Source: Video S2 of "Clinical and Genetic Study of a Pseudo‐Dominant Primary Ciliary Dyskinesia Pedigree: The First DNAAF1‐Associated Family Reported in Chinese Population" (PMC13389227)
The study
The authors examine a non-consanguineous Chinese family in which several members have features of primary ciliary dyskinesia, a disorder of motile cilia. They combine exome and Sanger sequencing, chest and abdominal imaging, nasal nitric oxide, electron microscopy and high-speed video of nasal cilia. DNAAF1 is a cytoplasmic protein needed to preassemble the dynein arms that drive ciliary beating.

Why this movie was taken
It is one of five high-speed recordings of nasal cilia, from four patients and one relative without the disease. The caption assigns it to III:2, a 7-year-old boy, the younger son of the first patient studied, who carries two different DNAAF1 variants (c.1930A>T and c.1022_1023del). File numbering leaves slight doubt: it could be his brother III:1, who has the same variants. One greyscale panel; no fluorescent marker is described. The text gives no frame rate, magnification or scale, and the two frames seen show no clock or scale bar.

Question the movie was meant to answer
Do the nasal cilia of this person move, and if so, how and how much?

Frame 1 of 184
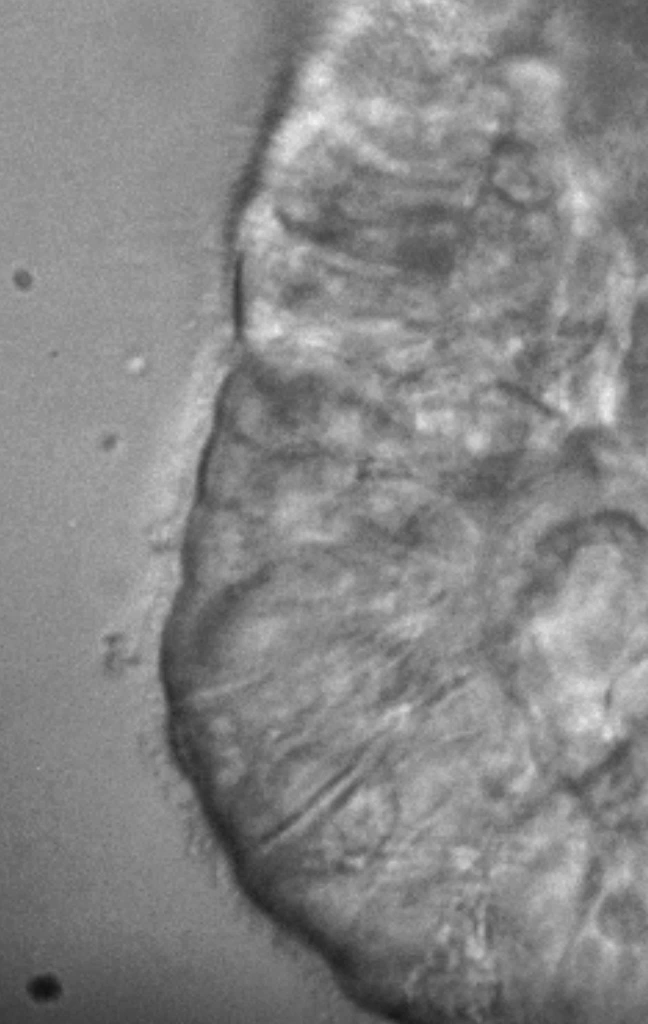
This is a piece of nasal epithelium seen edge-on: tall columnar cells packed side by side, their lateral borders running inward from a sharp apical surface that faces the surrounding fluid. A ciliated airway cell normally carries a couple of hundred motile cilia there. In each axoneme, dynein arms use ATP to slide neighbouring microtubule doublets, and the cilium converts that sliding into bending; neighbouring cilia coordinate their strokes to move mucus. The arms are built beforehand in the cytoplasm, with DNAAF1 among the assembly factors, and then carried into the cilium. In other patients, loss of DNAAF1 removes outer and inner arms and leaves cilia that are present but immotile or nearly so. The movie tests whether this boy's two variants do the same.

The cells have made cilia: a pale fringe lines the middle of the apical border, and finer hair-like projections continue around the lower curve. Ciliogenesis has therefore not failed outright, as expected if the fault lies in the motor. One short stretch above the fringe looks almost bare, perhaps a non-ciliated cell or cilia out of focus. Small clumps sit at the fringe's outer edge, possibly mucus or debris caught on ciliary tips. A single frame cannot show whether these cilia beat; the clumps and the free particles in the fluid will help reveal any movement.

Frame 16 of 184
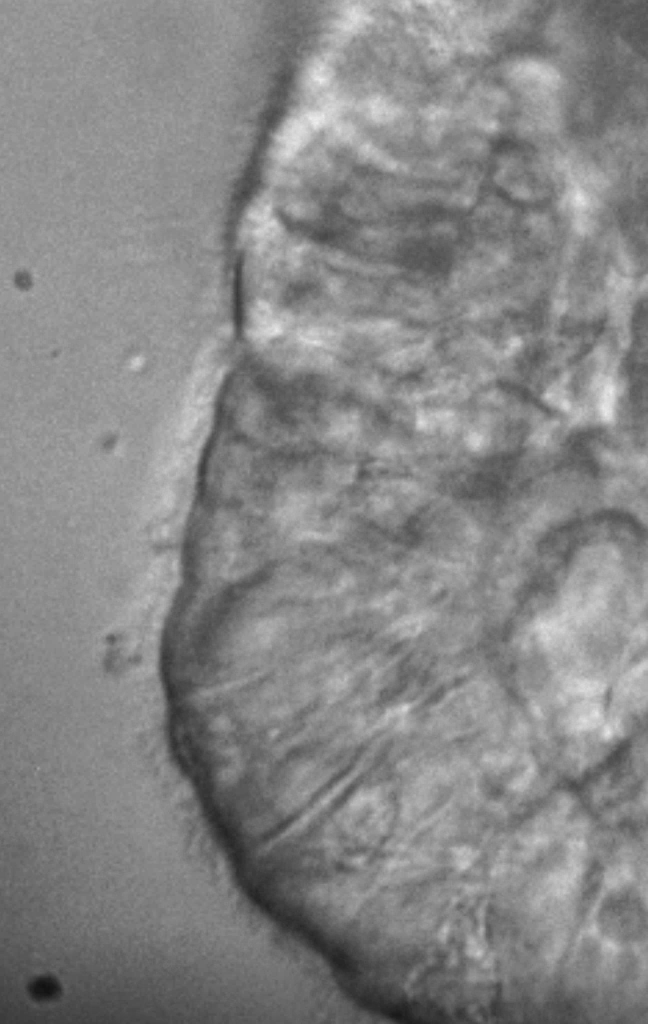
The cilia produce no visible stroke here, but this interval can say little about beating. Because the recording holds one image until frame 15, the cilia are seen across only a single step. Across it the fringe keeps its outline and height along the middle of the apical border, and the clumps at its outer edge stay in place. The cell bodies are also unchanged, so the epithelium is not being shaken by its own cilia over this step.

This would fit axonemes that lack enough working dynein to slide their doublets, the expected result if both DNAAF1 variants impair arm assembly. One step cannot show it: the frame rate is unknown, and a slow beat, or cilia caught near the end of a stroke, could look the same. The particles in the fluid barely shift, but that is no test of ciliary flow yet, since hardly any time may have passed.

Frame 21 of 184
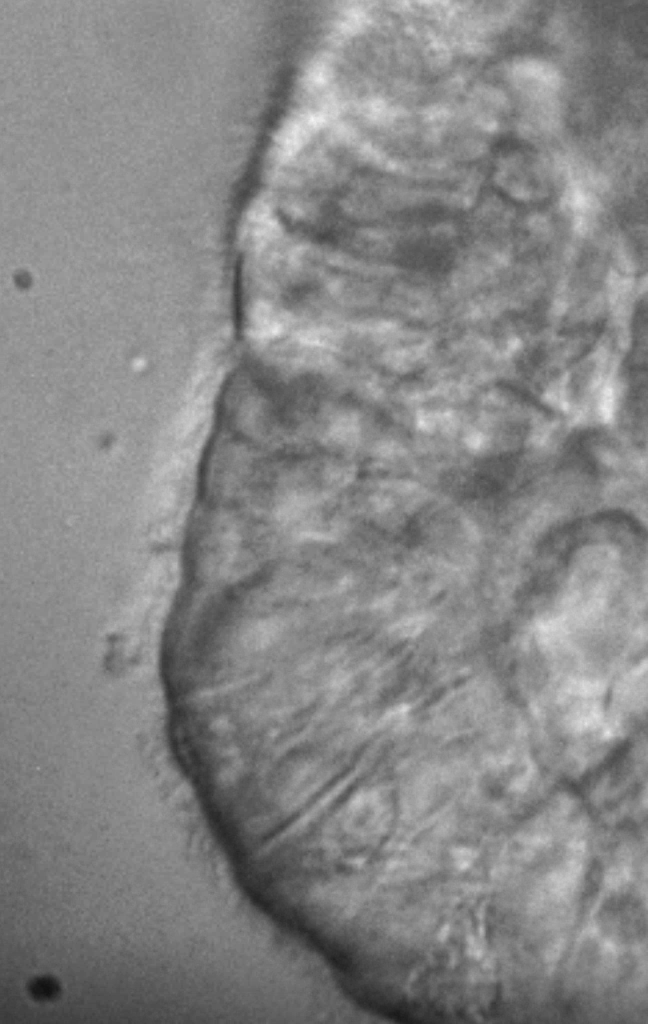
The cilia still make no visible stroke, and following them through five consecutive new frames strengthens that reading. The pale fringe keeps its lean and height, and the clumps at its outer edge stay attached in place; the faint changes in texture are no larger than the image noise in empty fluid. Normally beating cilia would be caught at varied phases, unless the frame rate happened to match the beat; a very small tremor could still be lost in noise.

The fluid just off the fringe shows no directed flow. Two small particles shift slightly, in different directions, and a tinier one fades and returns, probably by moving through focus. That looks like Brownian jiggling of free particles, so they are usable tracers, whereas the two larger dark spots stay fixed. Coordinated beating should carry nearby particles along together. Its absence fits cilia with too little working dynein, though movement alone cannot identify the missing arms.

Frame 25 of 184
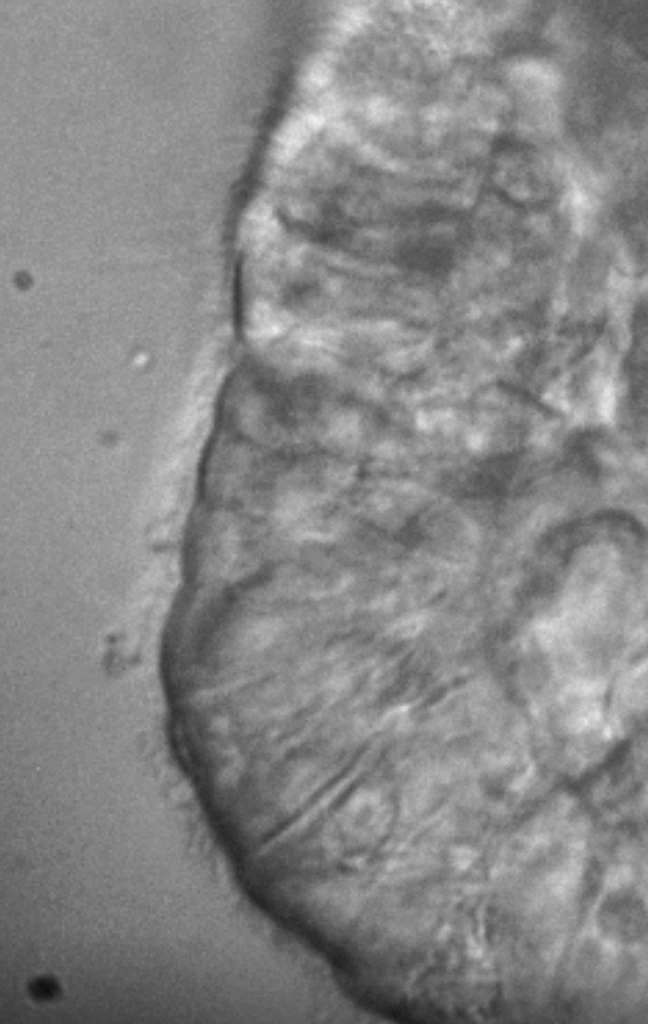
The cilia still do not beat: over these four frame steps the pale fringe keeps its lean and length, and both clumps on its outer edge stay on the same spots. The larger clump's outline varies no more than image noise would make it, so it gives no sign of a twitch beneath it.

The fluid is less clear-cut this time. The bright and the grey particle both finish displaced a short way along the border and slightly toward the epithelium, by about a tenth of the fringe's height. A tiny third particle, which gains and loses contrast as it probably crosses the focal plane, also ends displaced along the border the same way. That agreement could be a weak local drift. It could equally be chance, because three particles jiggling independently will quite often end on the same side over so few steps. With no stroke visible in the fringe, ciliary pumping is the less likely source. The cilia are probably standing as passive shafts, consistent with too few working dynein arms to bend their axonemes.

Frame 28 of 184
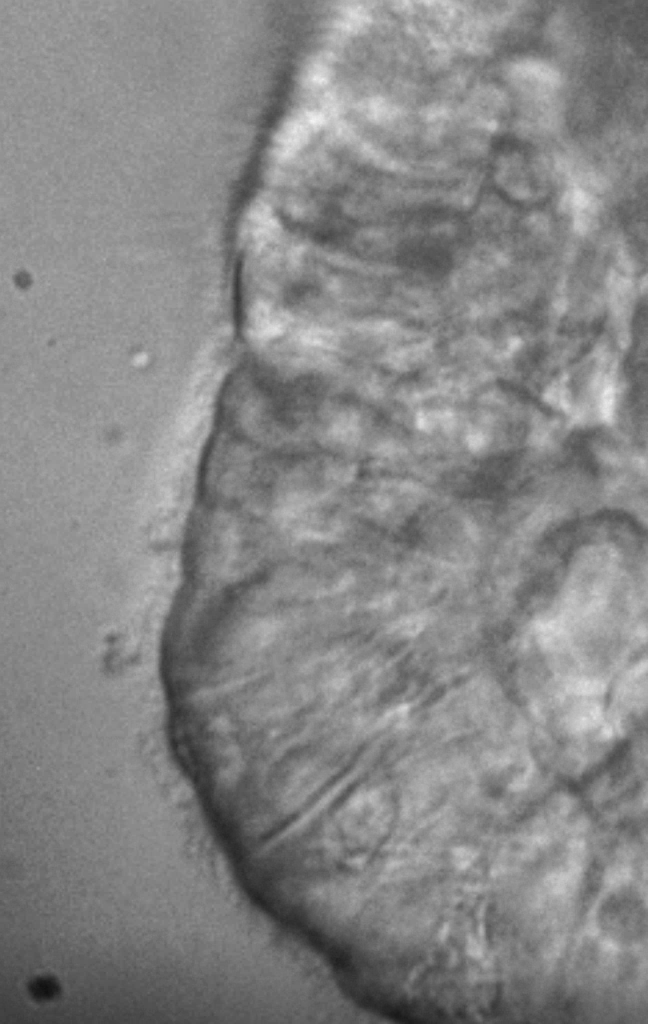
The cilia still hold still, and this now applies along more of the apical border. The pale fringe keeps the same lean and length through each step. The short projections on the cells above it also keep their orientation, with no bend passing from one to the next. I called part of this border almost bare, but faint, fine projections seem to extend from it too, so it may carry short or out-of-focus cilia.

The fluid shows no shared flow. The grey particle near the fringe shifts slightly toward the epithelium, and the tiny one sharpens into focus with a similarly small shift, while the bright particle between them and the cells ends almost where it began. Coordinated strokes should carry all three along, so thermal motion is the likelier cause. Ciliary immobility across neighbouring cells fits a shared motor defect, probably failed dynein-arm assembly, better than a few damaged cells, although general loss of ATP in the sample could look the same.

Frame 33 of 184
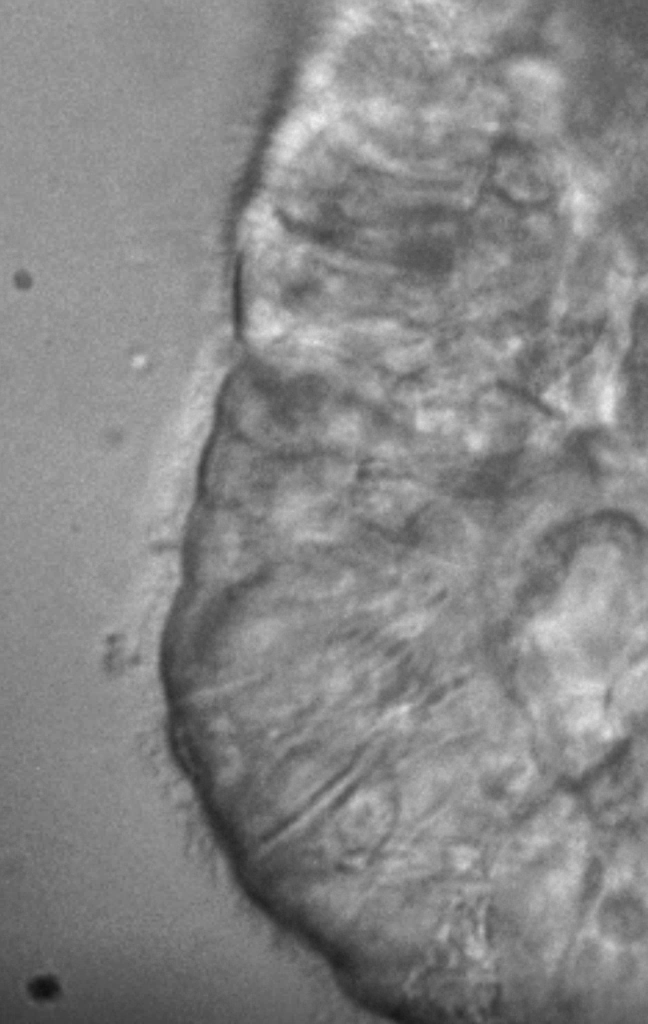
The cilia remain still, and nothing in this interval changes the reading of immobility. The small clump on the fringe's outer edge now looks more like the end of a thin strand that crosses the ciliary layer toward the cell surface, perhaps a few cilia stuck together or a thread of mucus. It keeps the same angle to the cell through every step, although its contrast varies slightly. Active strokes from the cilia around it should rock it back and forth, so the neighbouring axonemes are probably generating little or no bending force. The fringe and the finer projections along the lower curve likewise keep their lean.

The bright and grey particles make only tiny shifts, while the smallest one fades, probably by leaving focus. With so little movement, the fluid shows no measurable ciliary transport. This still fits missing dynein arms, but the movie cannot separate that from other causes of arrest.

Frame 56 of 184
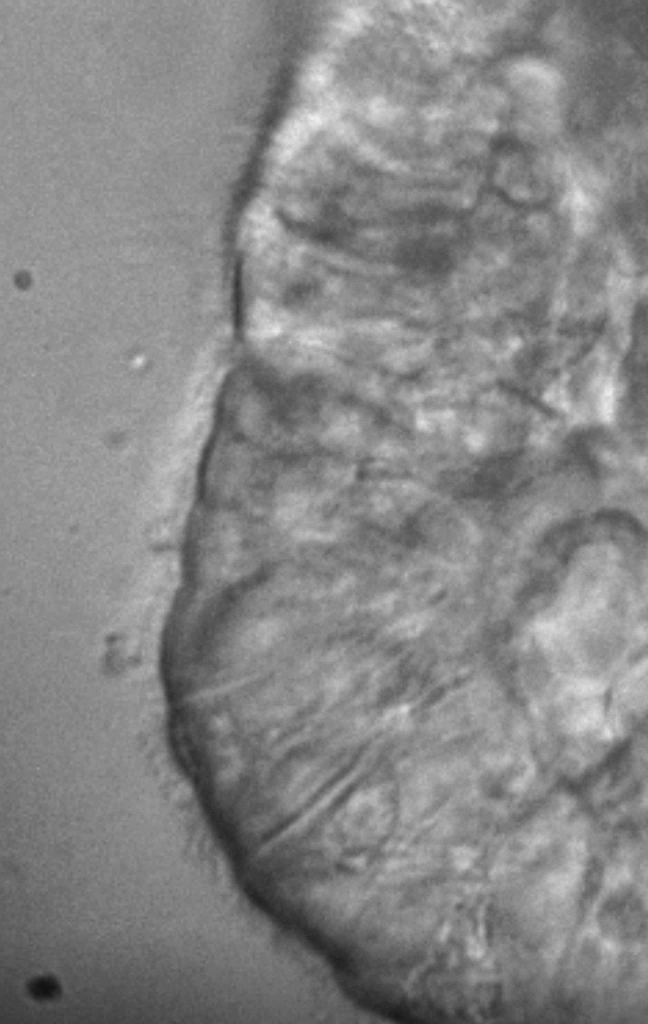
The cilia stay motionless. The pale fringe has the same lean and length in every new image, and the projections on the cells to either side of it keep their orientation. The stretch is shorter than its frame count suggests, because the recording repeats held images within it and offers only about eleven new views. Those views include runs of consecutive ones, and none shows a partial stroke.

The strand across the fringe keeps its angle, and the larger clump holds its place and shape, apart from image noise. Both would be rocked by active cilia around them.

The fluid also shows no sign of transport. The grey particle ends a little way along the border, the tiny one slightly farther from the epithelium, and the bright one where it started; a working carpet would carry them together. Near-absent dynein force remains the likeliest cause, though stillness alone cannot exclude cells that have lost ATP.

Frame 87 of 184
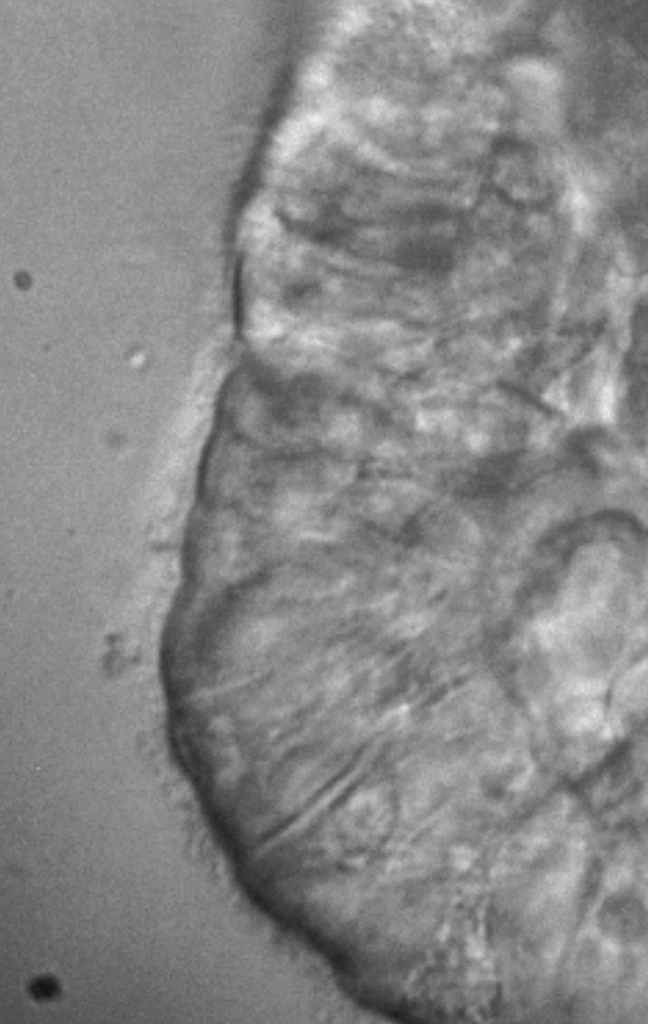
The cilia remain motionless, but this longer gap adds little, because the recording mostly holds repeated images and shows only four new ones. In those, the pale fringe keeps its lean and length, neither the strand across it nor the finer projections on neighbouring cells swing, and the larger clump keeps its place and shape.

The cell bodies are equally steady. Their lateral borders stay sharp, and a round, granular body among the lower cells, probably a nucleus, keeps its outline. The apical surface shows no new blebs or swelling, so the cells are not visibly breaking down. That makes gross cell damage a less likely cause of the arrest, although intact-looking cells can still be short of ATP.

The free particles shift only slightly and not together, but with so few new images they can hardly test for transport. A motor defect such as failed dynein-arm assembly remains a good explanation, neither strengthened nor weakened here.

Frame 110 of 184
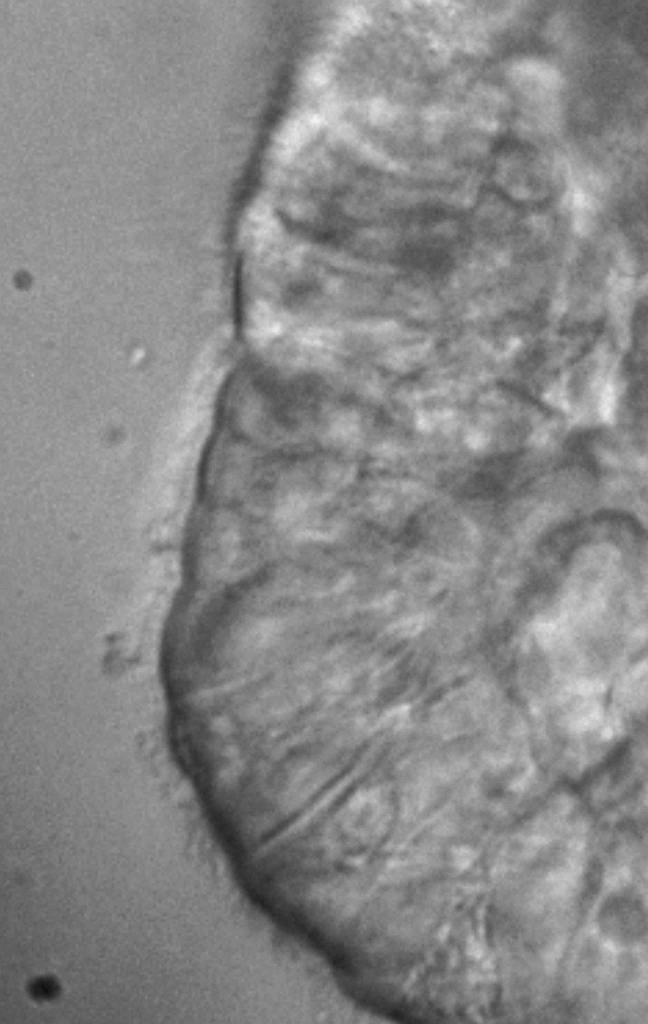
The cilia still do not beat, and the epithelium has not changed in any way that would revise the reading of immobility. After one more held image the recording runs on through new frames, and in all of them the pale fringe keeps its lean and length, the strand across it holds its angle, and the projections along the neighbouring cells do not swing. The larger clump stays in place with its shape unchanged.

The fluid needs a more careful reading this time. The bright and grey particles hold nearly still, then both edge a little way along the border, in the same direction, by about a tenth of the fringe's height, while the fixed dark spot does not move. The tiny particle outward of the strand, however, ends displaced about as far the opposite way. A working ciliary carpet should carry them much farther and together, so Brownian motion remains the likelier explanation, although a faint local drift cannot be excluded. Too little dynein force still fits best, with the same caveat about ATP loss.

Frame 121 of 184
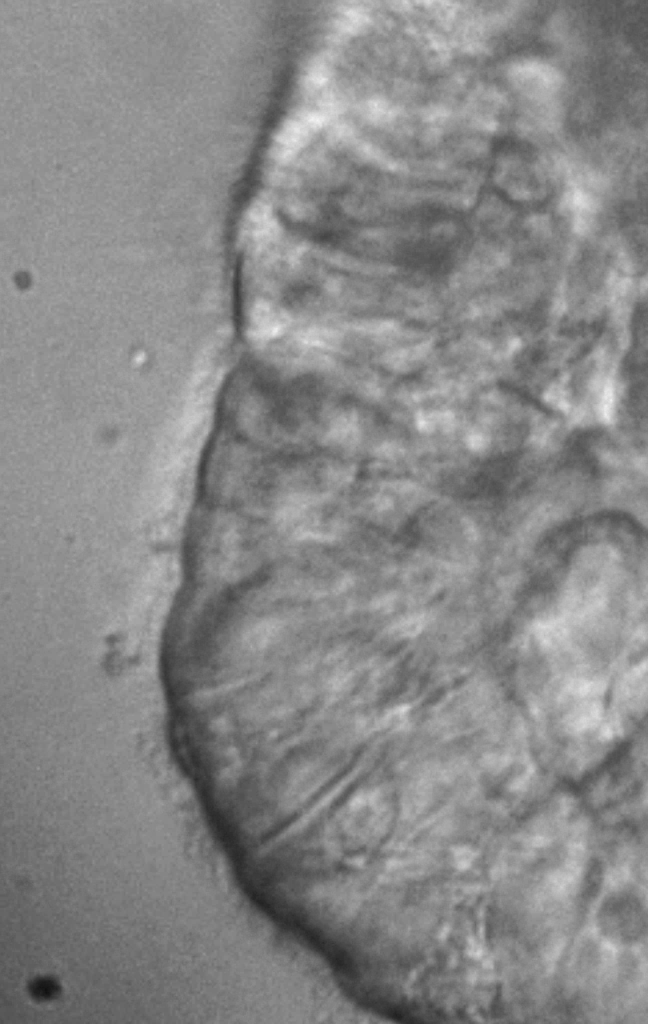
The cilia remain motionless: the pale fringe keeps its lean and length, and the strand across it holds its angle. The larger clump also keeps its place and shape, so nothing attached to the cilia is being rocked by them.

The fluid weakens the possibility of faint local drift that I left open last time. The grey particle, which had been edging along the border, now mostly moves away from the epithelium. The tiny one also ends a little farther out, while the bright one reverses its earlier shift along the border and edges slightly toward the cells. The two that moved together before no longer do, so thermal motion is the likelier cause. This still fits axonemes with too little dynein force to bend, and adds nothing new about which arms are missing.

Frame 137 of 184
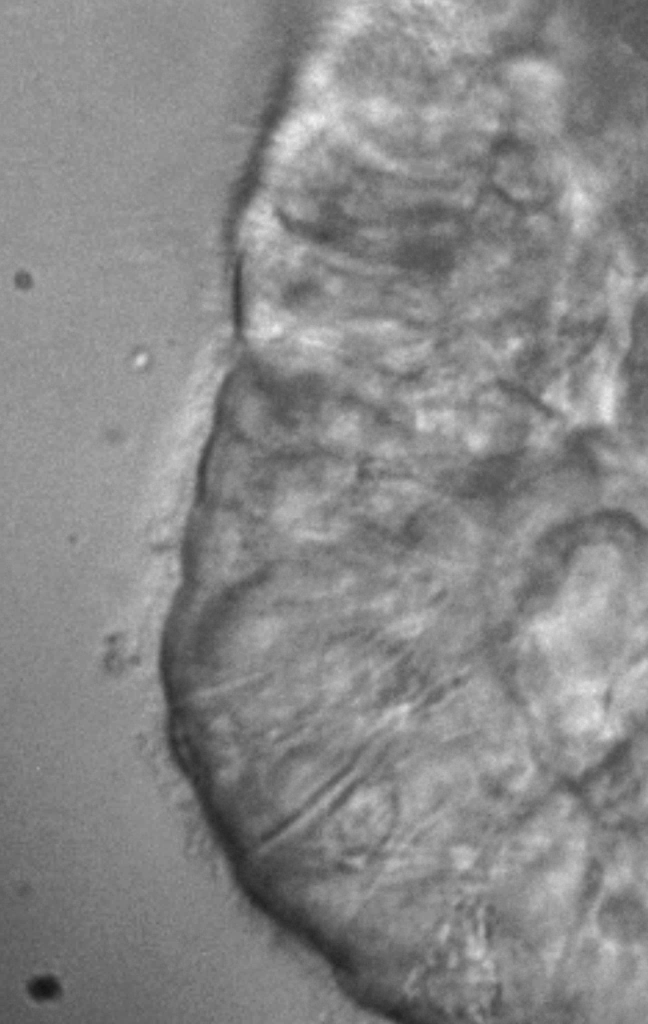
The cilia remain motionless. The pale fringe keeps its lean and length, the strand across it stays at the same angle, and the clump at its edge stays attached. The fine projections on the upper cells vary in clarity, but none swings, so a slight change in focus or contrast is likelier than a bend. Their immobility again spans neighbouring cells, as expected if a shared defect leaves the axonemes with too little dynein force.

The grey particle edges toward the epithelium with small back-and-forth steps, and the tiny one makes a smaller shift the same way, while the bright one, nearer the border, barely moves. A beating carpet should carry the nearest particle most and mainly along the surface, so this pattern suits Brownian motion better, although a faint drift in the fluid is possible. The movie still cannot tell missing dynein arms from ATP loss.

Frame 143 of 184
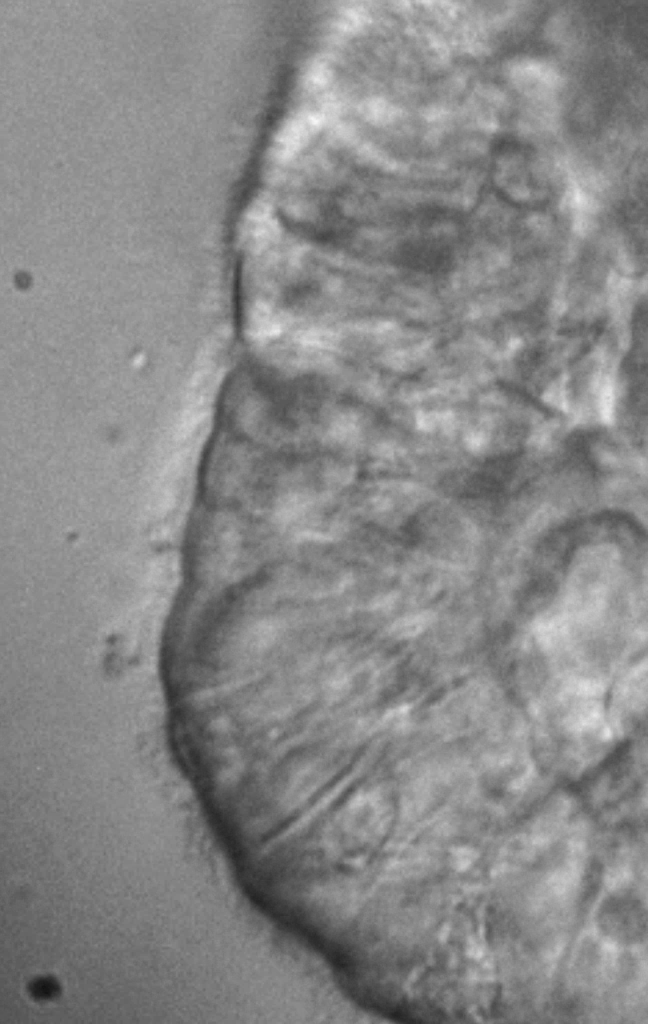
The cilia remain motionless through six consecutive frame steps: the pale fringe keeps its lean and length, the strand across it holds its angle, and the fine projections on neighbouring cells do not swing. The larger clump stays attached with its shape unchanged.

The free particles again behave like objects in fluid that nothing is pumping. The tiny one edges along the border and then steps partly back, ending darker and sharper, probably because it moved closer to focus. The bright one drifts slightly away from the cells and partly returns, while the grey one ends about where it began. Ciliary flow should carry all three along the surface in one direction, so the faint drift left open last time gains no support here. Axonemes with too little working dynein still fit best, with ATP loss not excluded.

